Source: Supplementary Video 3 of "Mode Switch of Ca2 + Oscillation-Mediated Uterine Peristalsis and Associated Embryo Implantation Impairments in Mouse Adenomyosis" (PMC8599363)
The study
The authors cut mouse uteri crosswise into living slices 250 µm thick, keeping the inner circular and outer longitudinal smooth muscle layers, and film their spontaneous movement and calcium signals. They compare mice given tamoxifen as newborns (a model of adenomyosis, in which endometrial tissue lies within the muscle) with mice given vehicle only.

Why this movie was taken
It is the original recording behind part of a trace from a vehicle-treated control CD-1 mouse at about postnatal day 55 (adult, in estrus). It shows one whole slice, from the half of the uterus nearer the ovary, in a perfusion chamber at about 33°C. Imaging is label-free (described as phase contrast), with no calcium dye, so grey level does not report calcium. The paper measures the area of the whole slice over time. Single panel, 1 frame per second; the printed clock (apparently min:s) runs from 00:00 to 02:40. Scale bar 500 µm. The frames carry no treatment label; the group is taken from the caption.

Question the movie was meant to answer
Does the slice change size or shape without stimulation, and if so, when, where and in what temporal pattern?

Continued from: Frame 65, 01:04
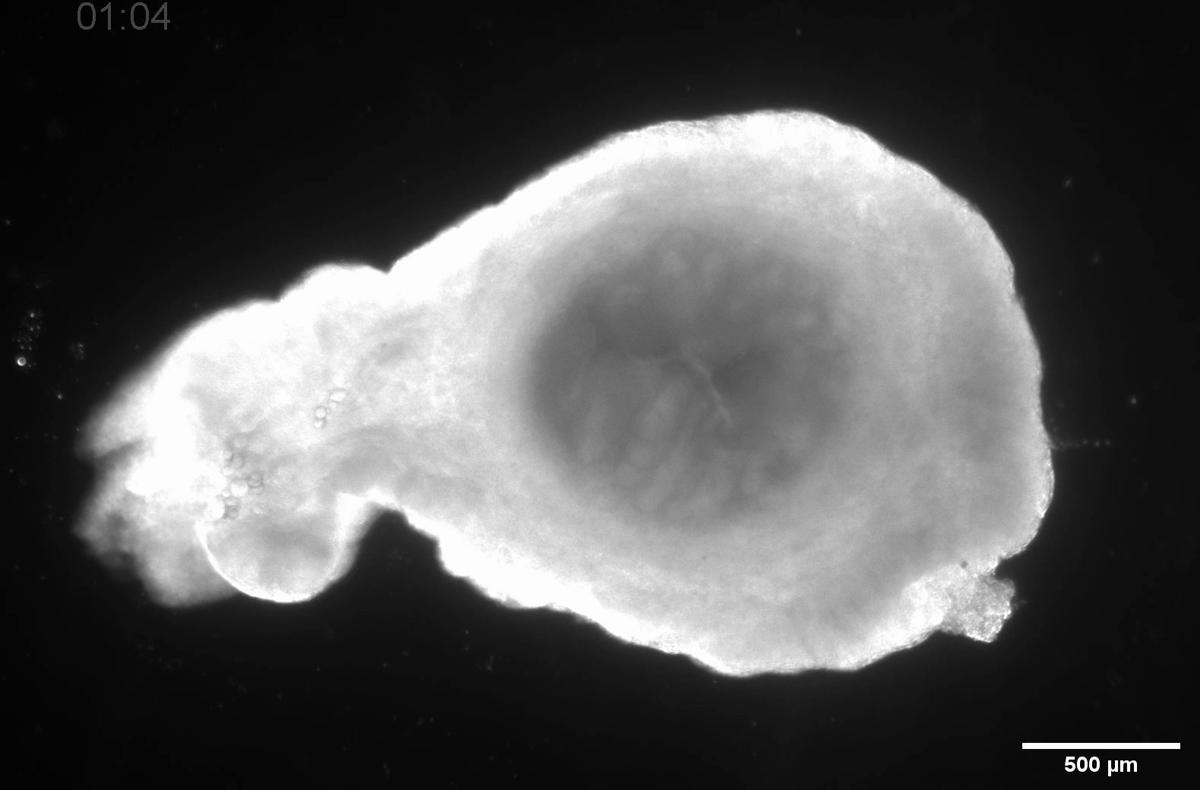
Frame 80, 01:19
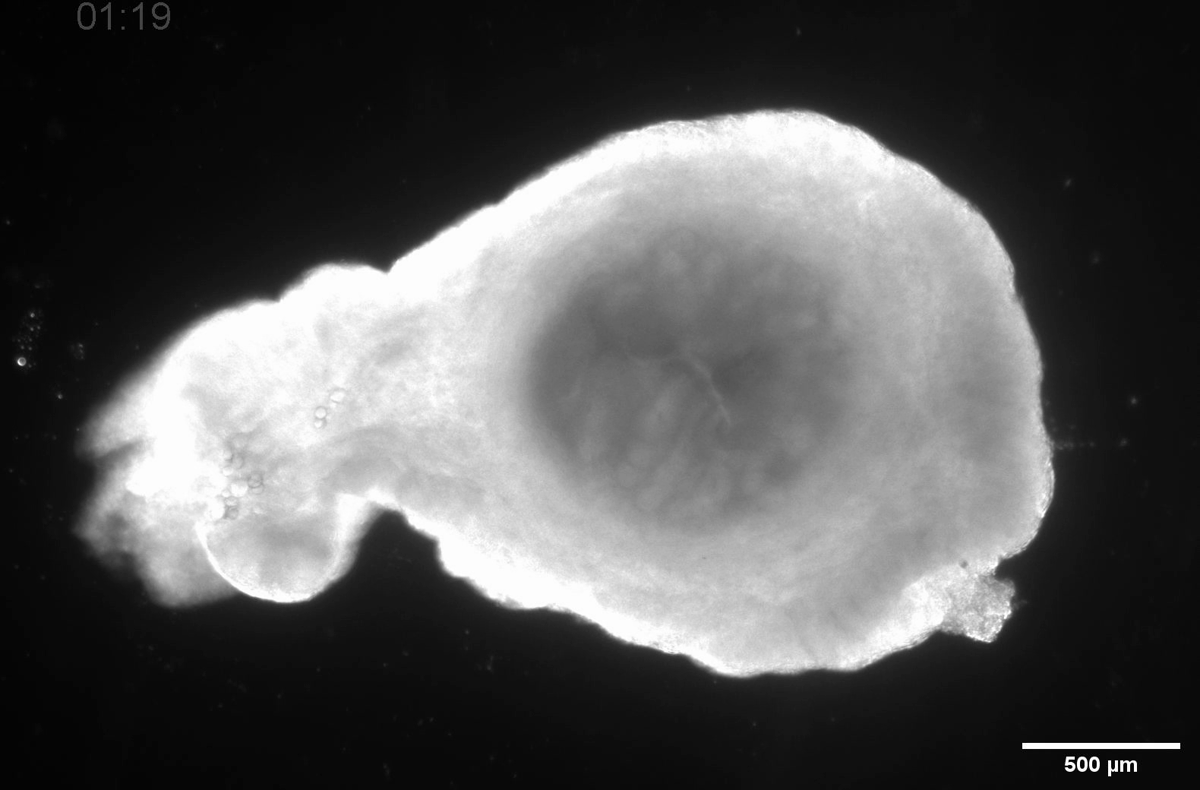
The muscle remains without contractions, and its relaxation is now almost complete. Over these 15 seconds no landmark moves by more than a few micrometres, but the whole slice still widens by about 0.15%, bringing it back to within 0.05% of its size just before the first contraction. The residual easing seen at 01:04 has therefore continued to slow without yet levelling off. At this scale, elastic recoil and any fading active tension cannot be told apart.

This is about the same slow widening seen in the first 18 seconds of the recording, which supports reading that opening phase as late recovery from an earlier, unfilmed contraction.

About 52 seconds have now passed since the second contraction began, more than six times the gap between the first two. This strengthens the reading of a short burst followed by a long silence. Pacemaking cells are probably below threshold, or firing locally without recruiting enough neighbours to move the wall, but fatigue or declining excitability after slicing could look the same unless contractions return.

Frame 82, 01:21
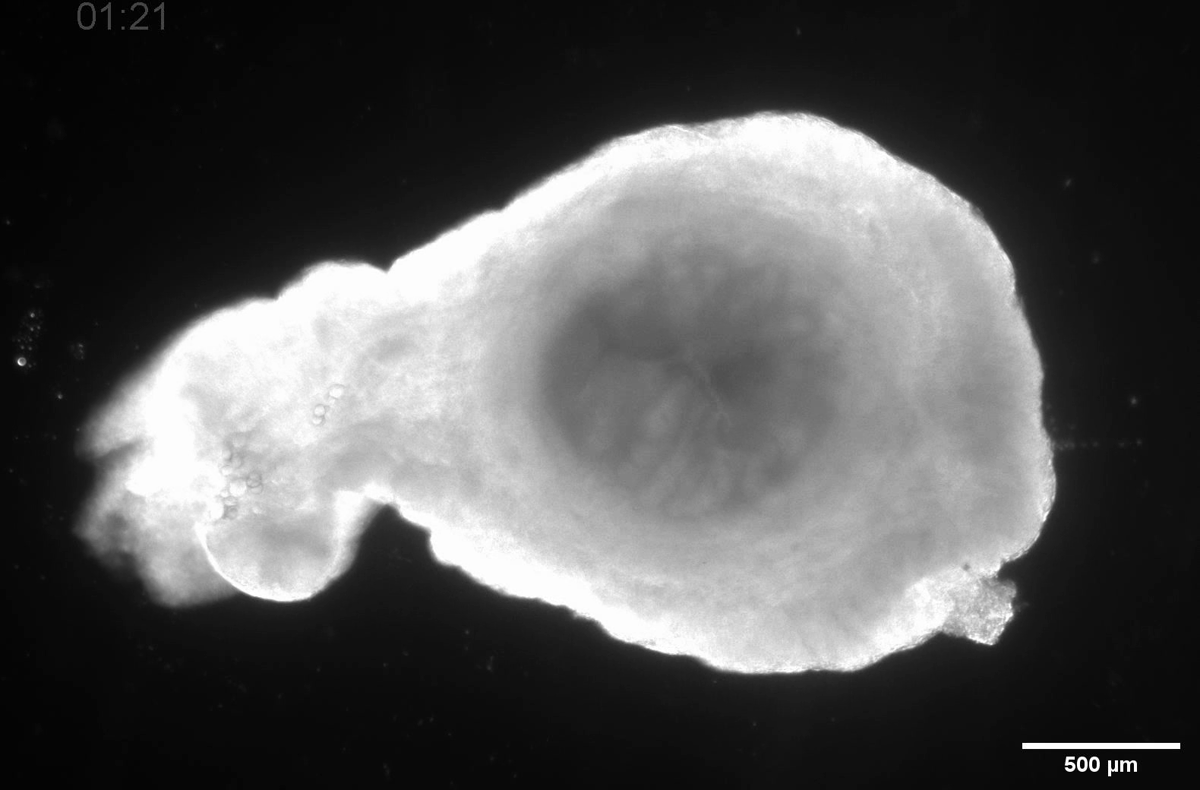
The muscle contracts again without added stimulus, about 53 seconds after the second contraction began, so the long silence was a rest interval and not a lasting loss of excitability. It starts beside the mesometrium: at 01:20 the wall between mesometrium and core slides about 20 µm toward the opposite notch and the notched flank serosa follows it toward the junction, while the far wall hardly shifts. By 01:21 the whole ring is squeezing. The endometrial border facing the mesometrium has moved inward by roughly 35 µm, the far-side border by some 25 µm, and the core has lost about 7–8% of its area as its lumen blurs. The mesometrial droplets shift slightly away from the uterus, as if nudged by the thickening wall.

Faint curved bands become clearer around the core, probably circular bundles gathering as they shorten. The third start on this side, with the far wall following within a second, fits excitation spreading around the ring from a repeatable site, though a consistently softer wall remains possible. Intervals of about eight and 53 seconds suggest irregular or burst-like pacing.

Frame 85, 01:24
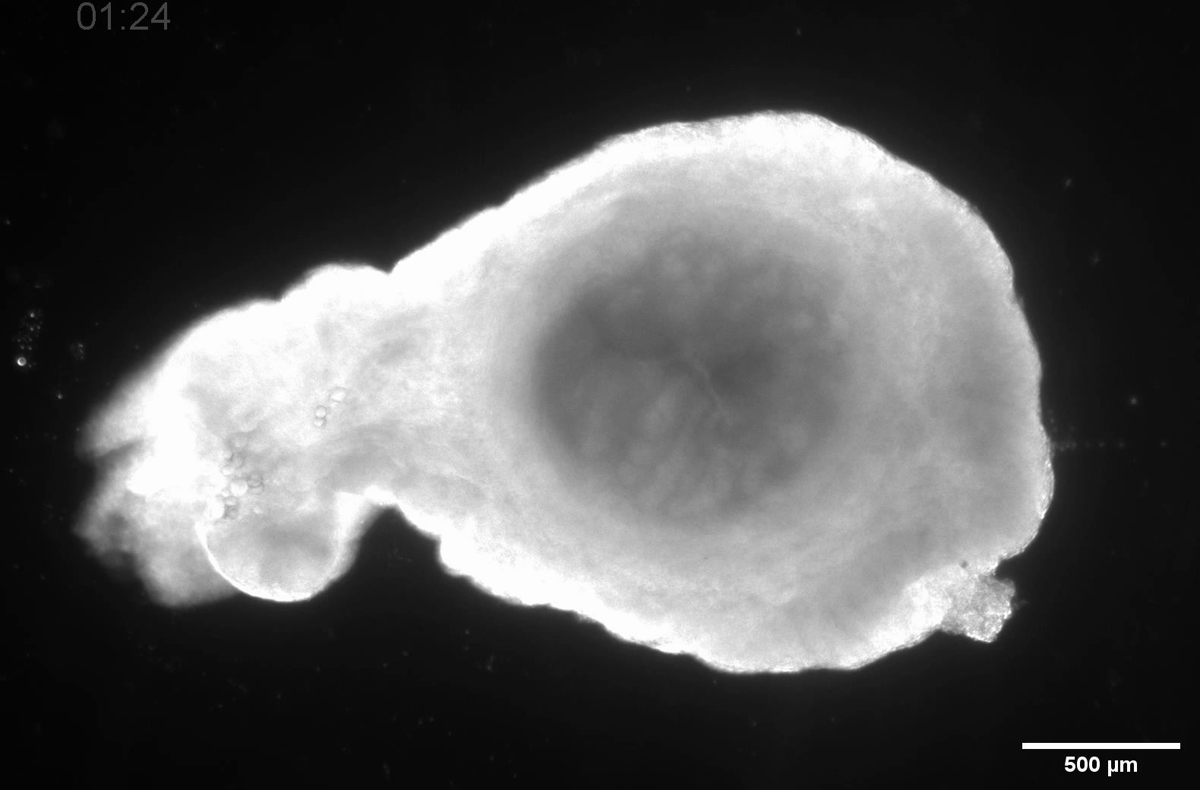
The third contraction peaks at 01:22 and then relaxes. In its last second of shortening the far-side endometrial border draws in by about 10 µm more and the far serosa slides further along the wall, while the border facing the mesometrium simply holds. At 01:22 the core is about 9% and the whole slice about 1% smaller than just before. By 01:24 the mesometrial border has moved back by roughly 20 µm, the notched flank serosa has slid several tens of micrometres away from the junction, the far-side border has also eased, and the outline has begun to reopen. The lumen sharpens as the core regains width.

The core has already recovered about half of its lost area within two seconds, but the outline only about a sixth. Both turn in the same second, so ordinary relaxation explains the reversal. Their different speeds suggest either that tension near the serosa fades later or that soft endometrium recoils faster than the wall. The far side reaching its peak last again fits activation arriving there later, which calcium imaging would be needed to confirm.

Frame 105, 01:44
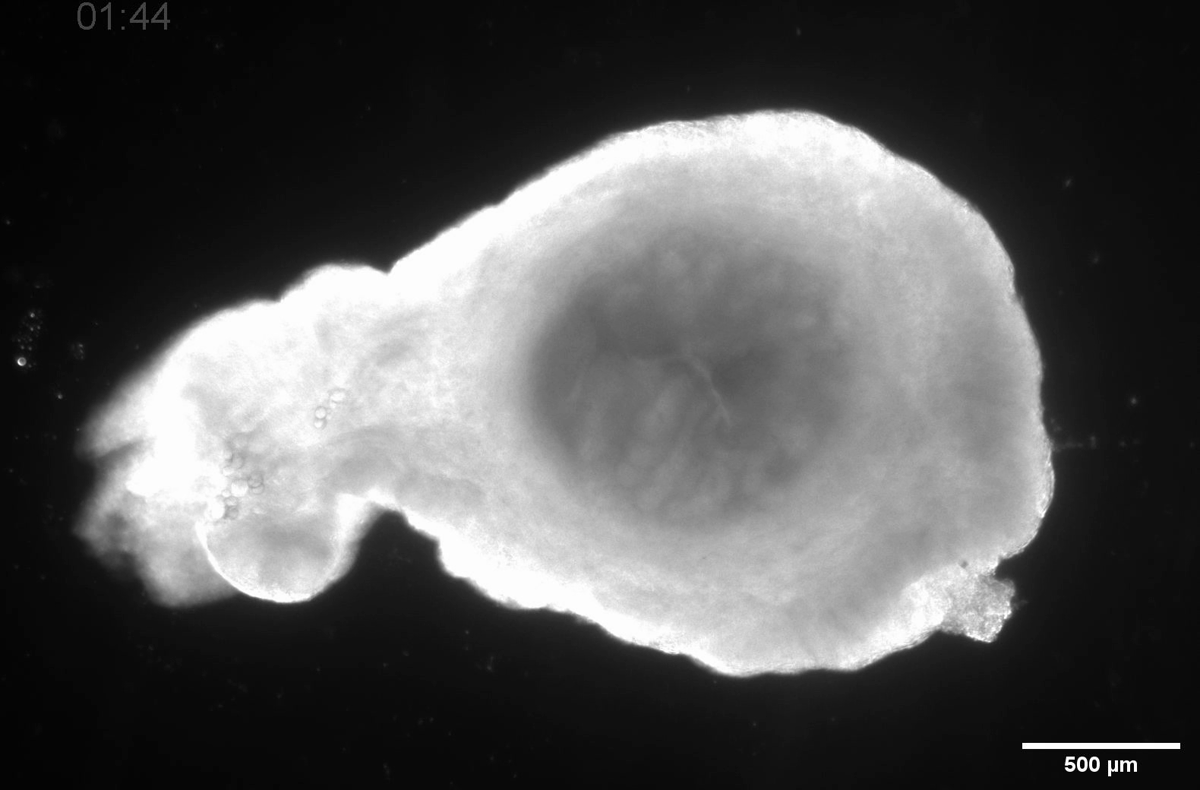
The muscle relaxes slowly after its third contraction, and no fourth occurs in these 20 seconds. The endometrium re-expands by roughly 10 µm toward the mesometrium and the lower flank, and the serosa of that flank bulges outward by a similar amount. The far wall and the droplets hold nearly still. The lumen sharpens again, as expected when the core is decompressed or settles back into focus.

This recovery follows the same slowing course as the one after the second contraction: the outline reaches half-recovery about seven seconds after the peak and is within about 0.2% of its resting size by 01:44. A single smooth decline of this kind probably reflects calcium clearance, myosin dephosphorylation and elastic recoil acting together. The repeat suggests that relaxation speed is a stable property of this muscle and wall.

No partner contraction comes about eight seconds after 01:20. The third event is single rather than paired, which weakens the idea of regular two-contraction bursts and leaves irregular pacing as the safer reading.

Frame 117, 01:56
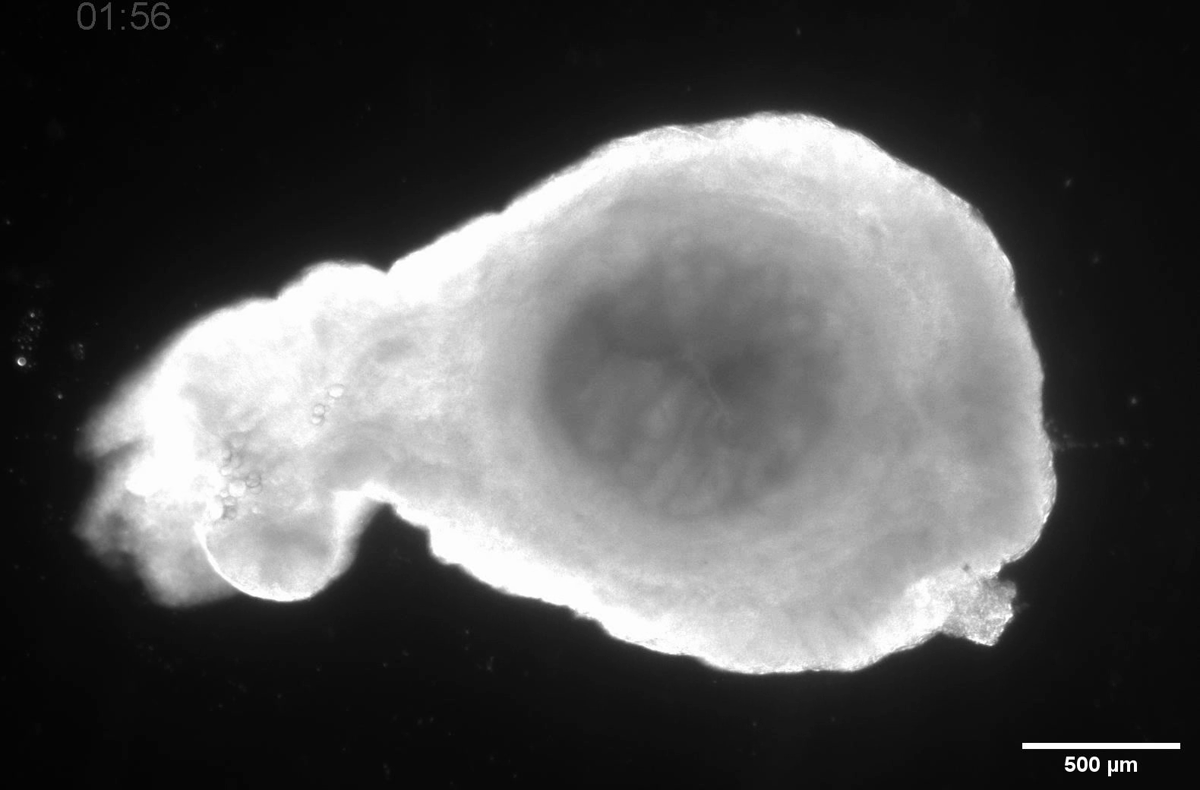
The muscle contracts a fourth time without added stimulus, about 35 seconds after the third began, following a rest in which the slice had crept back to its full resting size by 01:54. At 01:55 the mesometrial side moves alone: the wall beside the core slides about 25 µm toward the opposite notch, the border facing the mesometrium moves in by nearly 30 µm and the notched flank serosa slides toward the junction, while the far wall stays put. By 01:56 the far side has joined, its endometrial border drawing in by some 25 µm and its serosa sliding about 15 µm. The core has lost about 8% of its area, its lumen fades and curved bands become clearer in the surrounding wall.

A one-second lag from mesometrial to far side fits excitation spreading around coupled circular fibres from a preferred site, although passive pulling across the wall could add to the delay. The stable strength suggests that calcium entry and myosin activation recover well within half a minute, though neither is measured. Intervals of about 8, 53 and 35 seconds support irregular spontaneous pacing: probably, pacemaking cells reach threshold or recruit enough coupled neighbours at variable times.

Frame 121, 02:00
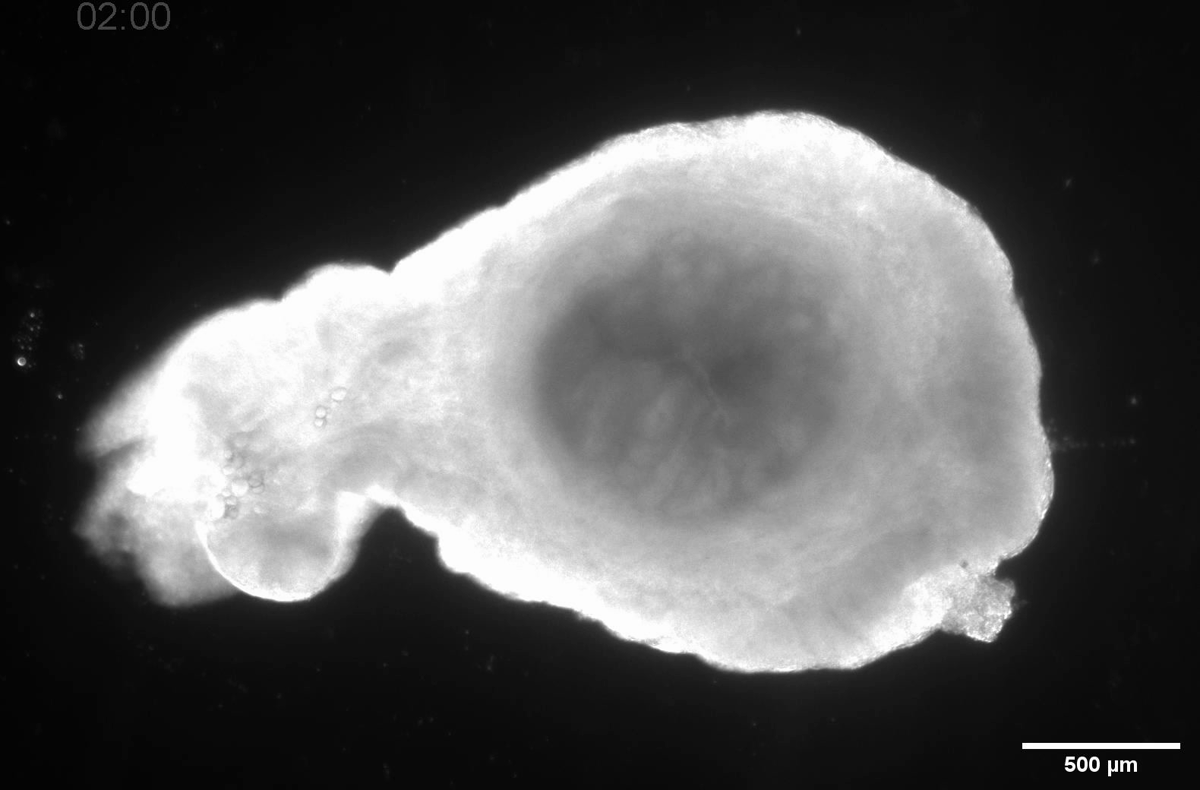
The fourth contraction lasts longer than the others because the muscle squeezes a second time before it relaxes. At 01:57 the notched flank serosa and the wall beside the mesometrium start to slide back, as if letting go. At 01:58 they reverse again: the flank moves toward the junction, the border facing the mesometrium is pushed inward by several micrometres more, and the whole slice reaches a low about 1.35% below its resting area. Only then does the muscle relax, and by 02:00 the mesometrial border has moved back by roughly 20–25 µm while both core and outline reopen.

A second inward movement on the same side is hard to explain by passive recoil, so the mesometrial fibres were probably activated again about three seconds after they first shortened. A second burst of action potentials, or a wave re-entering the region, could do this; electrical activity is unmeasured and one-second sampling makes the timing rough. The deeper reduction in slice area fits the second shortening adding to tension left by the first. As after earlier contractions, the core reopens faster than the outer outline.

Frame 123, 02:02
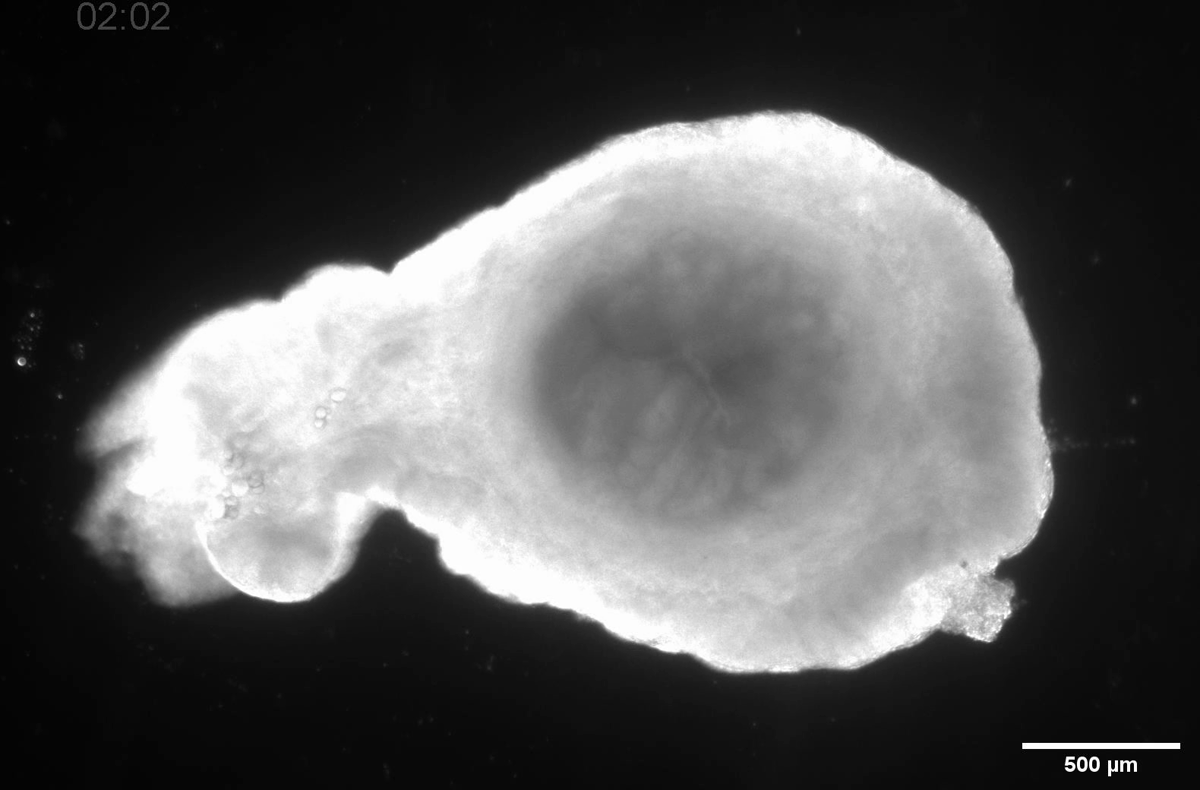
The muscle keeps relaxing after its fourth contraction, more slowly than before. Over these two seconds the core regains about 1.6% of its resting area and the outline about 0.2% of the slice area. The far-side endometrial border eases by around 5 µm, the border facing the mesometrium by less, and the flank serosa moves a few micrometres further outward. The lumen and endometrial folds look slightly crisper, which fits a little less compression or a small return to focus.

The slowdown is gradual, not an abrupt stop, so it looks like the later part of one relaxation, with calcium clearance, myosin dephosphorylation and elastic recoil probably continuing together. The slice is still about 1% below its resting area, so the muscle has not yet returned to rest and probably still carries some tension.

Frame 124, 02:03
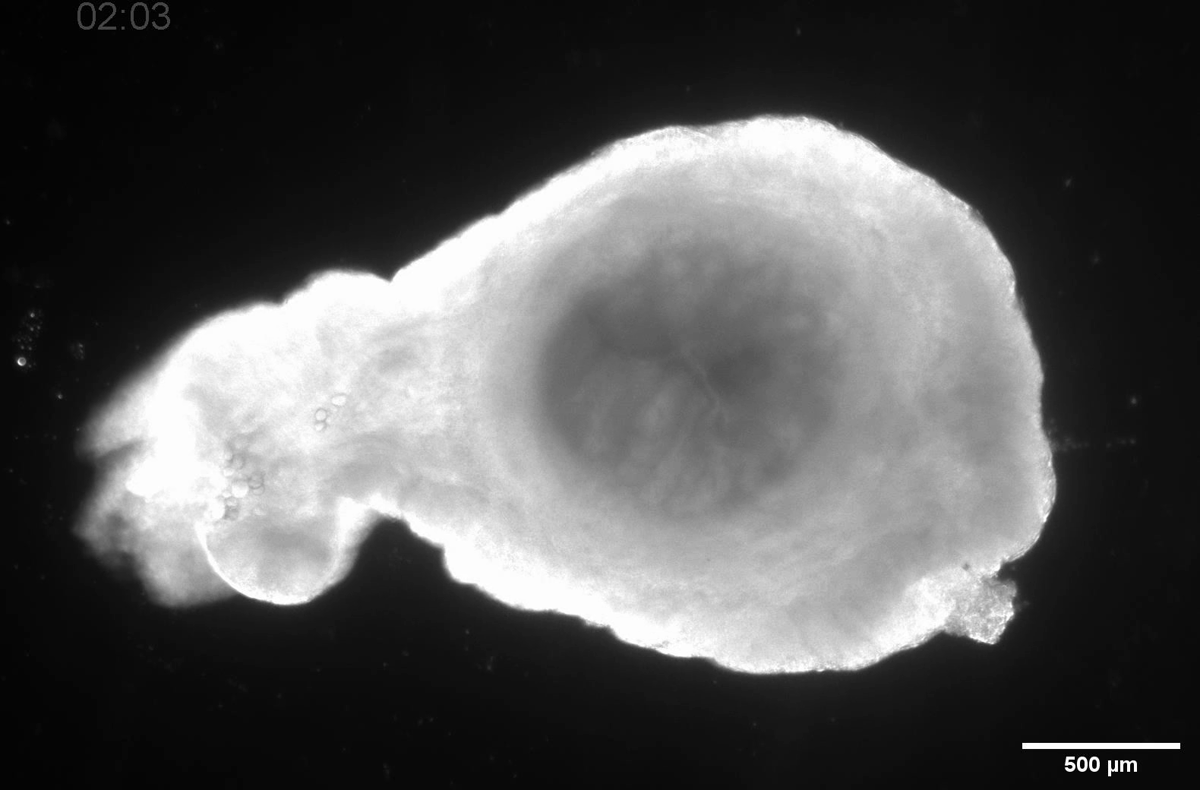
The muscle contracts again without added stimulus, about eight seconds after the fourth contraction began and before that one had fully relaxed. Within one second the core loses about 3–4% of its area, and curved bands become clearer in the wall around it, probably circular bundles shortening.

This contraction begins differently. The mesometrial base and the wall beside it slide some 15–30 µm toward the notched flank, the reverse of the earlier starts, and the notched flank serosa moves about 35 µm away from the junction. The opposite notch is drawn about 20 µm inward and the serosa beyond it retreats by 15–20 µm. The far-side endometrial border already comes in by about 20 µm, whereas the endometrial folds nearest the mesometrium have moved only about 10 µm. The nearer droplets shift some 15 µm while the outer ones stay put, so the base is being pulled, not the whole slice. The lumen stays sharp.

A different group of circular fibres, on the lower or far side of the ring, has probably led this time. Variable starting sites are thought to be usual in myometrium, with no fixed pacemaker found (PMC13134432). Closely paired events now reappear, weakening the view that the first pair was exceptional.

